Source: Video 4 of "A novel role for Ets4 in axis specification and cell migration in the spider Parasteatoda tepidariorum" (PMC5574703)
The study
The authors look for genes acting in early axis formation in spider embryos, and test the candidate Pt-Ets4 by knocking it down and by expressing it in cells that do not normally make it.

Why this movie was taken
It compares control and Pt-Ets4-expressing cell clones in several living embryos. Single blastomeres were injected at late stage 1 with capped mRNA, giving a small marked clone within the germ-disc (the embryonic pole of the embryo). Top row, A-D: four embryos given EGFP-NLS alone (control). Bottom row, E-H: four embryos given EGFP-NLS plus an EGFP-Pt-Ets4 fusion. Only the EGFP channel is shown, in greyscale; both proteins localise to nuclei, so bright dots are nuclei of marked cells. Clones in the two rows have comparable positions in the germ-disc. Stage labels are printed, from st.4 in the first frame to st.8 in the last. Filmed at room temperature; frame interval and scale are not stated.

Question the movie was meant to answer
Does expressing Pt-Ets4 in a clone change the behaviour and arrangement of its cells compared with control clones, and is any effect consistent between embryos?

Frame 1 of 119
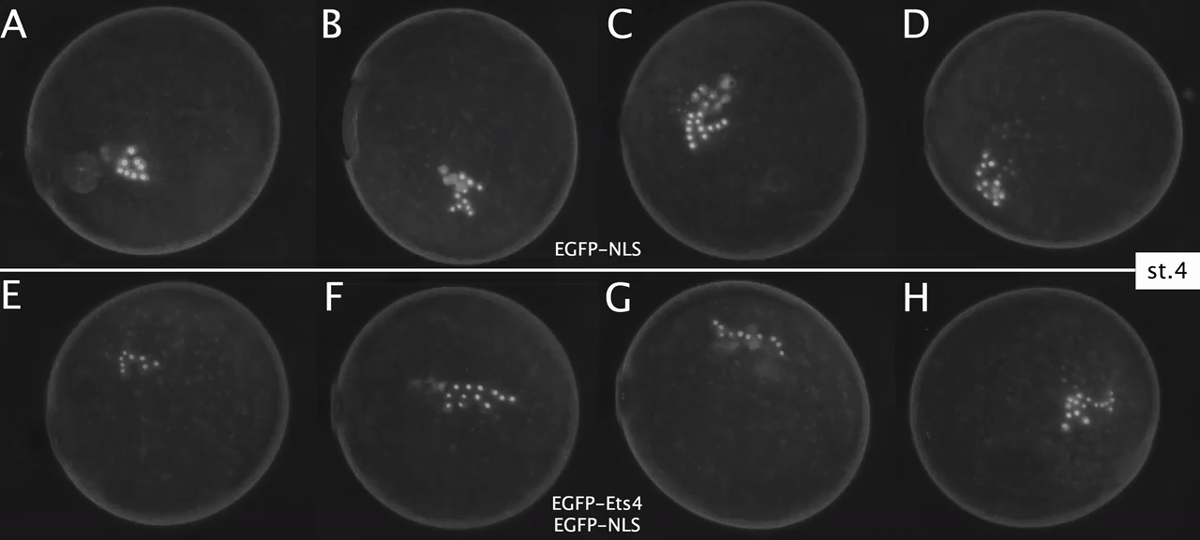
Each embryo is a sphere of yolk carrying a germ-disc, a mostly single-layered epithelium that will make the spider's body. In normal development, known from other work, a cell cluster at the disc centre becomes the cumulus, which migrates beneath the epithelium to the rim; BMP signalling from it helps break the disc's radial symmetry, and the disc then opens and reshapes into a segmented germ band. Ets4 is normally made specifically in those internalised cumulus cells (PMC9353575), so the experiment asks whether the factor alone can change the behaviour of ordinary disc cells. Mosaic injection suits this, because each marked clone sits among wild-type neighbours that are mostly invisible here.

At stage 4 the clones are small, coherent families of roughly 8 to 20 cells, descended from one blastomere. Their nuclei are mostly separate and fairly regularly spaced, some in short files, as expected for cells sharing an epithelial sheet. Some cells in controls B and C and in Ets4 clones F and G instead show EGFP spread through the cytoplasm. They may be dividing, with nuclear envelopes broken down, or be larger yolk-rich cells; one frame cannot tell. Ets4 clones E-H look similarly open, so no consistent effect is evident yet. Nuclear EGFP shows that the injected mRNAs are translated, but the shared label cannot separate Ets4 fusion from EGFP-NLS.

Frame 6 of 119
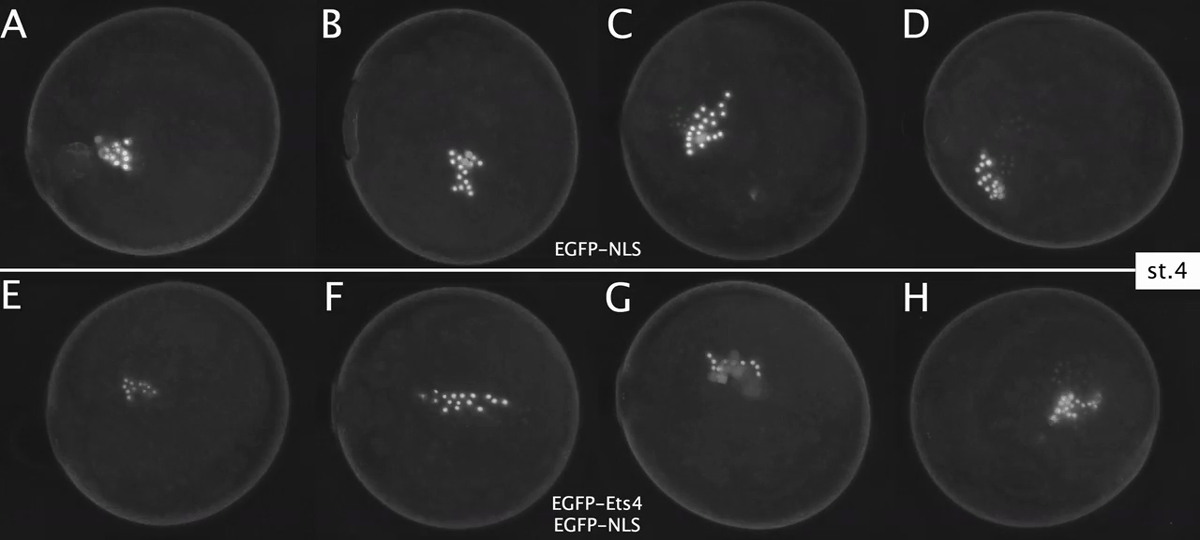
Marked disc cells are dividing while the clones shift position and, in some embryos, pack more closely. In control C, the cells with diffuse EGFP resolve by the next new image into discrete nuclei. This fits mitosis: the nuclear envelope breaks down, EGFP spills into the cytoplasm, and it is re-imported into the daughter nuclei. Ets4 clone E does the same, going from about 8 nuclei through a diffuse phase to around 10 or 11 smaller ones, so Ets4 expression has not blocked proliferation. The larger diffuse cells in G persist across the interval and may be different, perhaps deeper or yolk-associated.

Clones B, E, G and H move toward the middle of the visible face, and H becomes denser. This probably reflects germ-disc condensation, in which, from other work, cells shrink and extrude yolk without migrating singly (PMC4982120), so marked cells are carried along with unmarked neighbours. Because it occurs in both rows, it is not evidence of an Ets4 effect.

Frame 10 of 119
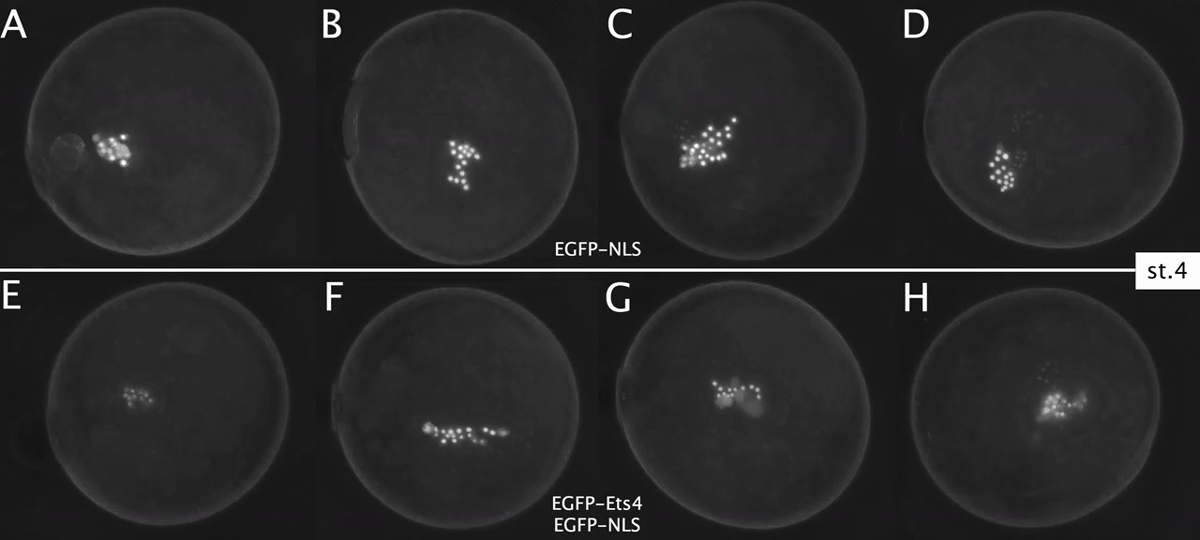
Marked disc cells keep dividing, but neighbours within a clone are out of step, so by stage 4 these families no longer share a synchronous cell cycle. In control B, a pair of diffuse cells resolves into discrete nuclei. In C, diffuse signal fades in one cell and appears in others at the clone's edge, next to newly resolved nuclei. Ets4 clone G does the same in its row of small cells, and F has a few diffuse cells at one end, so Ets4-expressing cells still appear to cycle. G's large diffuse cells persist throughout, which sets them apart from passing mitoses.

Most clones also creep across the disc and pack slightly closer, F and C most clearly, as expected if the whole disc is still condensing. H is becoming crowded and blurred, perhaps from dividing or overlapping cells, but control A is about as compact. Crowding alone therefore doesn't yet separate the rows, and nothing shows cells leaving the epithelium.

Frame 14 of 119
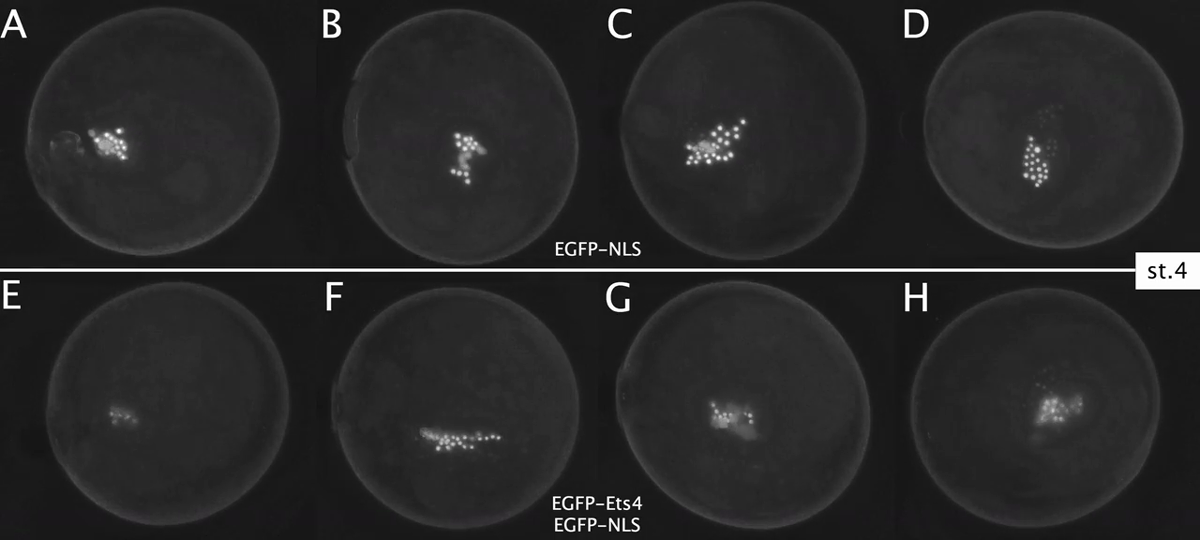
Marked disc cells go through another round of division, which helps refine an earlier point: clones are not synchronous as a whole, but adjacent cells often divide together. In control D, EGFP spreads into the cytoplasm across one flank while the other flank keeps sharp nuclei. It then returns to discrete, more numerous nuclei, as expected when nuclear envelopes re-form. One large, bright nucleus beside that patch stays intact throughout, so it is probably at a different cycle phase. Ets4 clone F shows the same patchy wave at one end, and controls B and C now have newly diffuse cells.

D shifts toward the middle of the visible face as an intact patch, with its faintly marked neighbours moving along, which fits whole-disc condensation better than individual migration.

Ets4 clone E keeps its brightness, but its nuclei blur into one another, while G and H remain blurred. Their cells may be dividing, overlapping or beginning to sit deeper. F still has separate nuclei, so no consistent Ets4 effect or clear exit from the epithelium is established yet.

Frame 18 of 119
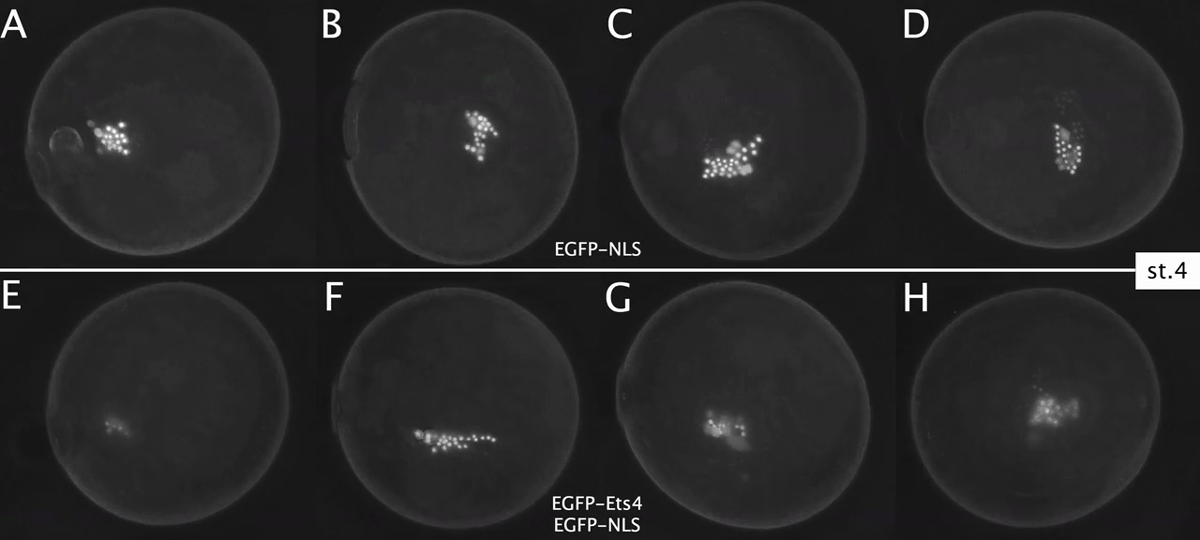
Mitosis passes through the control clones patch by patch, and each divided patch becomes more finely cellular. In C, the diffuse central cells re-form small, close-set nuclei. The neighbours with larger, wider-spaced nuclei then turn diffuse in their turn, as expected if they are one division behind. A and B also resolve into sharp nuclei, and D has newly diffuse cells within its patch. The smaller, closer nuclei suggest division with little growth, so some of the crowding is probably due to division as well as disc condensation. B, C and D keep drifting as coherent patches.

Ets4 clone F behaves much like the controls, with most of its diffuse end resolving into nuclei, although one or two irregular bright bodies stay at the tip. E, however, begins to fade, losing about 15% of its signal, and gains no obvious nuclei, while haze persists around G and H as control cells regain sharp nuclei. Prolonged mitosis now seems a less likely explanation for that haze; deeper or overlapping cells are possible. With F as an exception, and depth unmeasured, this is only a hint of an Ets4 effect.

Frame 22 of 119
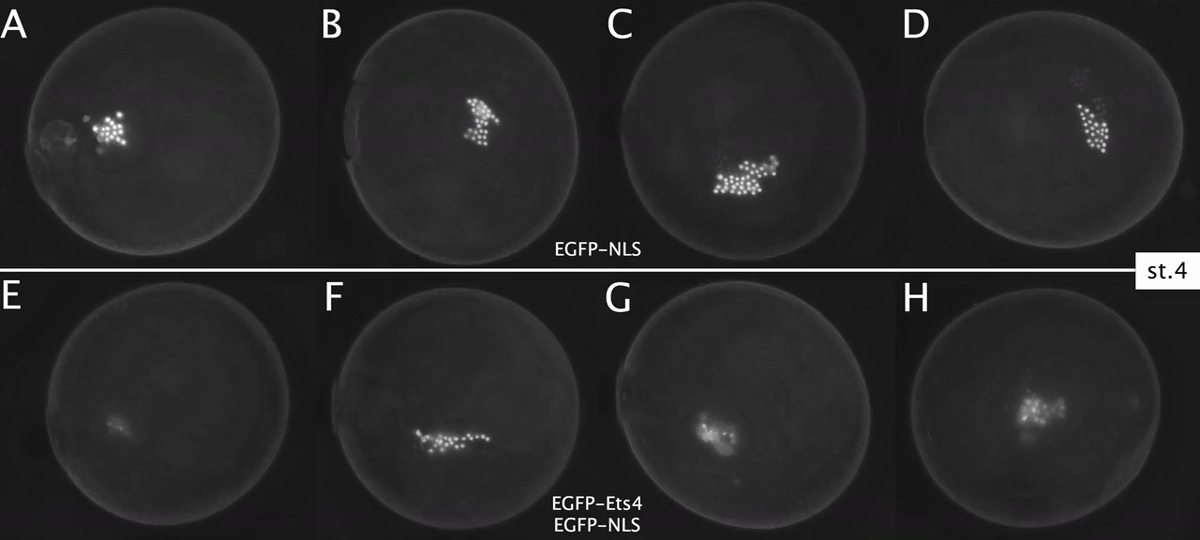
Control clones finish another patch of divisions and return to an orderly epithelial arrangement, while three of the four Ets4 clones stay blurred. In C, mitosis passes along the clone: each diffuse patch re-forms nuclei, then the next neighbours with large nuclei turn diffuse and resolve into smaller, closer ones, leaving mainly the far tip diffuse. This supports those cells having been one division behind. D's diffuse cells also resolve into an evenly spaced patch, and B's lower end follows. D and its faintly marked neighbours keep drifting together, as expected of cells carried within one sheet.

Ets4 clone E shrinks to a fading smear, G loses some distinct nuclei as its haze becomes more compact, and H keeps sharp nuclei amid haze. Control nuclei have re-formed meanwhile, so mitosis alone fits poorly. Apical constriction and sinking below the surface is the likelier cause: in a companion movie of membrane-labelled clones (Video 2 of this study), Ets4 cells narrow at the surface and drop out of the sheet during disc formation, while a control clone stays in it. Here that remains inferred, since cell outlines and depth are not shown. F remains an open, elongated clone, so the difference is not yet uniform.

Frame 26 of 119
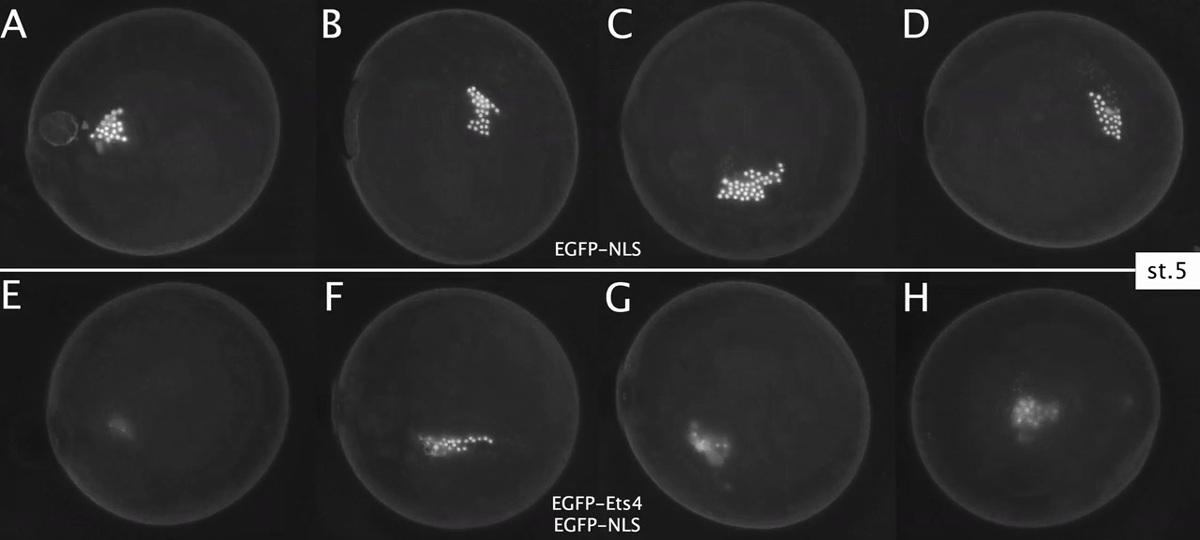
The embryos enter stage 5, when, from other work, the disc has formed and the cumulus begins migrating. Control clones stay in epithelial order. In C, the far tip completes the delayed division I noted, its diffuse cells resolving into separate nuclei, so the whole clone is again an open, regularly spaced patch. B stays sharp, while a few cells in A and D turn diffuse, probably entering the next mitoses.

Ets4 clone F, so far the control-like exception, now changes at one end: the nuclei there draw into a denser group with haze among them, while the opposite end remains an open file. This could be another patch of mitosis, as seen at that end before, or the start of clustering. Only re-forming sharp nuclei would favour mitosis.

E remains a faint smear, G's haze shifts shape with few distinct nuclei, and H's nuclei become less sharp. Their persistent blur, beside C's prompt recovery, still favours overlapping or deeper cells, but depth is not measured.

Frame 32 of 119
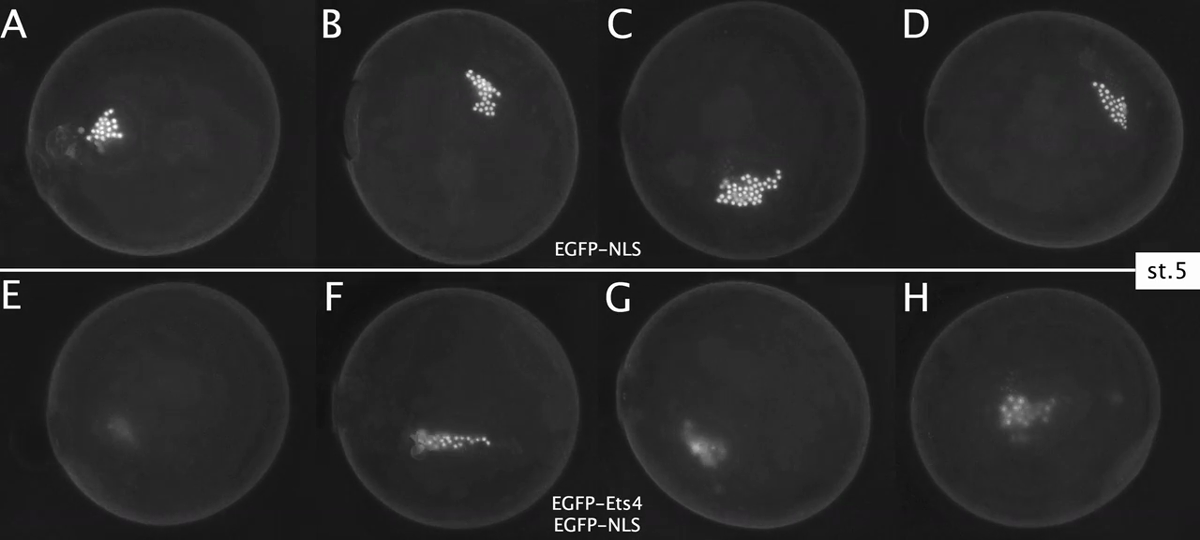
Control cells keep cycling without losing their epithelial arrangement. In A and D the diffuse cells noted earlier have resolved into separate nuclei, and D already has new diffuse cells, first at one tip and then along one flank. In C a large, bright nucleus at the clone's edge stays intact for most of the interval, then turns diffuse along with some haze among its neighbours, probably as its cell enters mitosis. The control patches barely change shape, so the disc is fairly quiet at its surface. Any cumulus migration would go unseen, because those cells are unmarked.

Ets4 clone F does not return to order in the same way. Its crowded end stays hazy and gains rounded, hollow-looking bodies, while the opposite file keeps sharp nuclei. This weakens a single round of mitosis as the explanation and makes local clustering more likely, although successive divisions or damaged cells remain possible. E's smear keeps fading and G is a haze with few distinct nuclei, whereas H still shows blurred nuclei in a dense group with a looser flank. All four Ets4 clones now differ from controls to some degree, but sinking beneath the epithelium is still not shown directly.

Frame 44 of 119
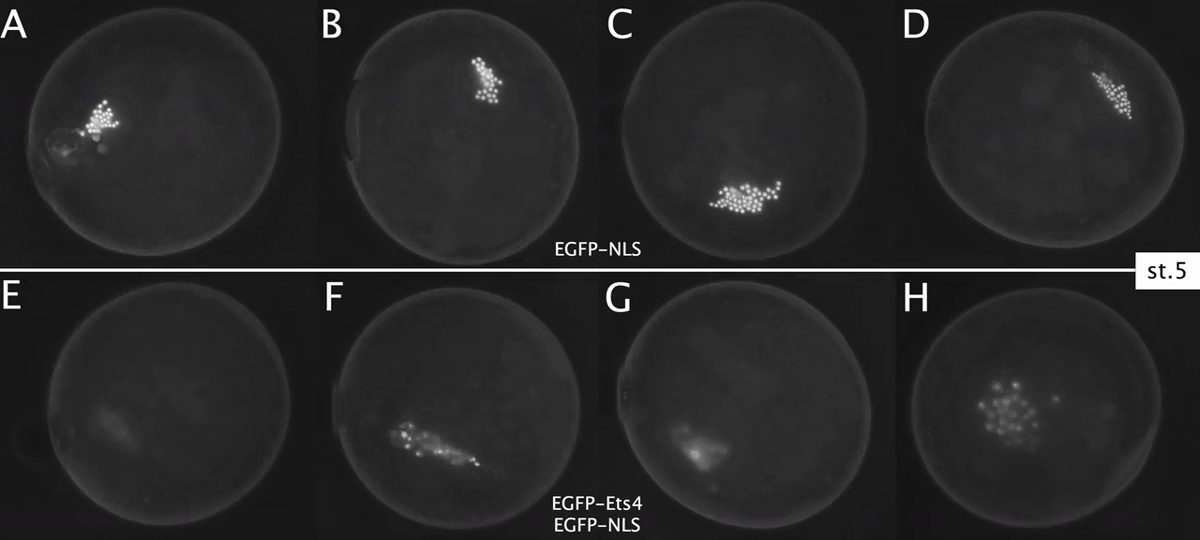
Ets4-expressing cells now lose the arrangement that control cells keep, most clearly in F and H. F's ordered file breaks up as the clone tilts and widens, leaving a few sharp, bright nuclei scattered among many dim, blurred ones. Such a mixture suggests cells at different depths, with some still near the surface and others probably below it. H's dense group loosens into a broader, rounder cluster of soft, separated nuclei, so my emphasis on clustering was too narrow: Ets4 cells can also spread apart.

Control cells divide without this loss of order. In C, a diffuse patch appears mid-interval and promptly resolves into close-set nuclei within the same coherent clone, so mitosis alone poorly explains F and H.

Ets4 may be weakening epithelial attachment and promoting delamination and motility, somewhat like the cumulus cells that normally make it. E stays a faint smear and G a compact haze, so the four clones share persistent blur but not one shape. Depth still isn't measured directly.

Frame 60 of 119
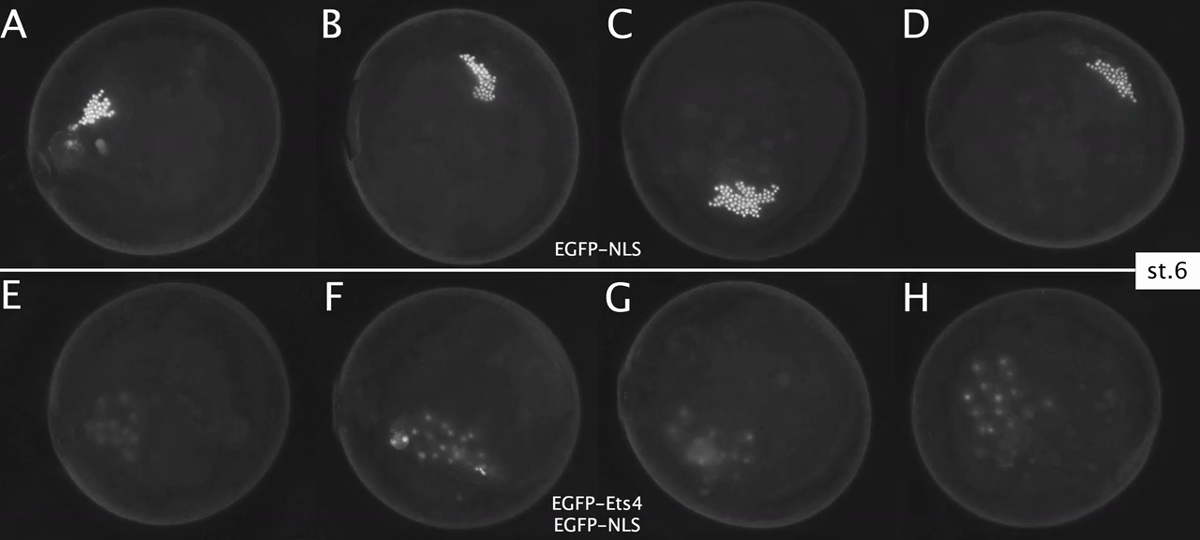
Ets4-expressing cells now disperse in all four embryos, so the effect is becoming consistent. E's smear gradually resolves into about a dozen dim, separate nuclei, G's compact haze breaks up into nuclei spreading around a blurred core, and F and H widen further. Clustering and blur therefore look like an early phase, followed by scattering, as would fit cells that leave the epithelium, loosen from one another and migrate beneath it. The soft nuclei support a deeper position without proving it. The bright groups at F's ends look different: one is a rounded body holding bright lumps, the other a tight, curved cluster of fragments, so dying cells or debris are possible there.

Control clones enter stage 6 as coherent patches after a large round of division. Diffuse patches sweep through C and appear at B's lower end and A's tip, promptly re-forming close-set nuclei; C goes from roughly 45 to 75 or more nuclei and B from about 26 to 45. Neither division nor whole-disc movement therefore easily explains the scattering.

E shows hardly more nuclei than after its early division, and F stays near 20. Ets4 cells may have slowed or stopped cycling, although hidden nuclei could be missed.

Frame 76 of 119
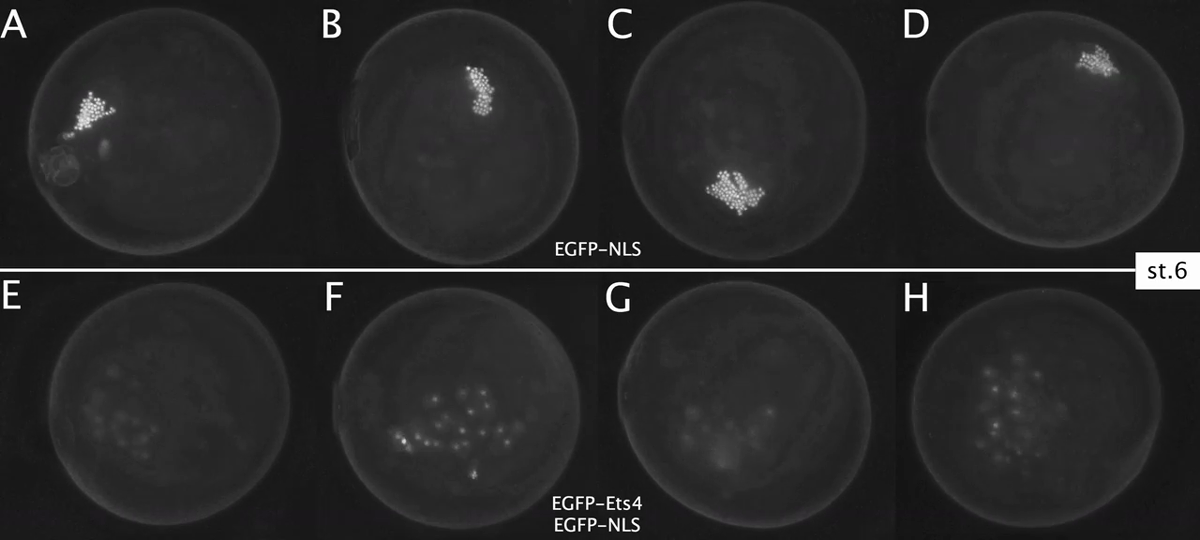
Ets4-expressing cells keep moving apart as individuals, while control cells deform together as a sheet. In F, the rounded bright body at one end breaks up into separate bright spots strung toward the middle of the clone; they could be nuclei released late or fragments. The curved bright cluster at the other end stays nearly in place as dimmer nuclei spread past it. Spacing between F's nuclei grows by about a third, and this change of neighbours fits motile cells that have lost epithelial attachment. E spreads faintly and G's blurred core thins further. H's nuclei, already widely spaced, draw out into a longer group with haze along one flank and stay apart.

Control clone C shortens along its long axis and deepens across it, while D becomes more compact as it drifts, although its place near the embryo's curved edge may exaggerate this. Both stay coherent, probably carried by the stage 6 reshaping of the disc, when radial symmetry is lost. Small diffuse patches at C's edge resolve again, so some divisions continue. F gains few nuclei and shows no clear division wave, which supports slowed cycling without proving it.

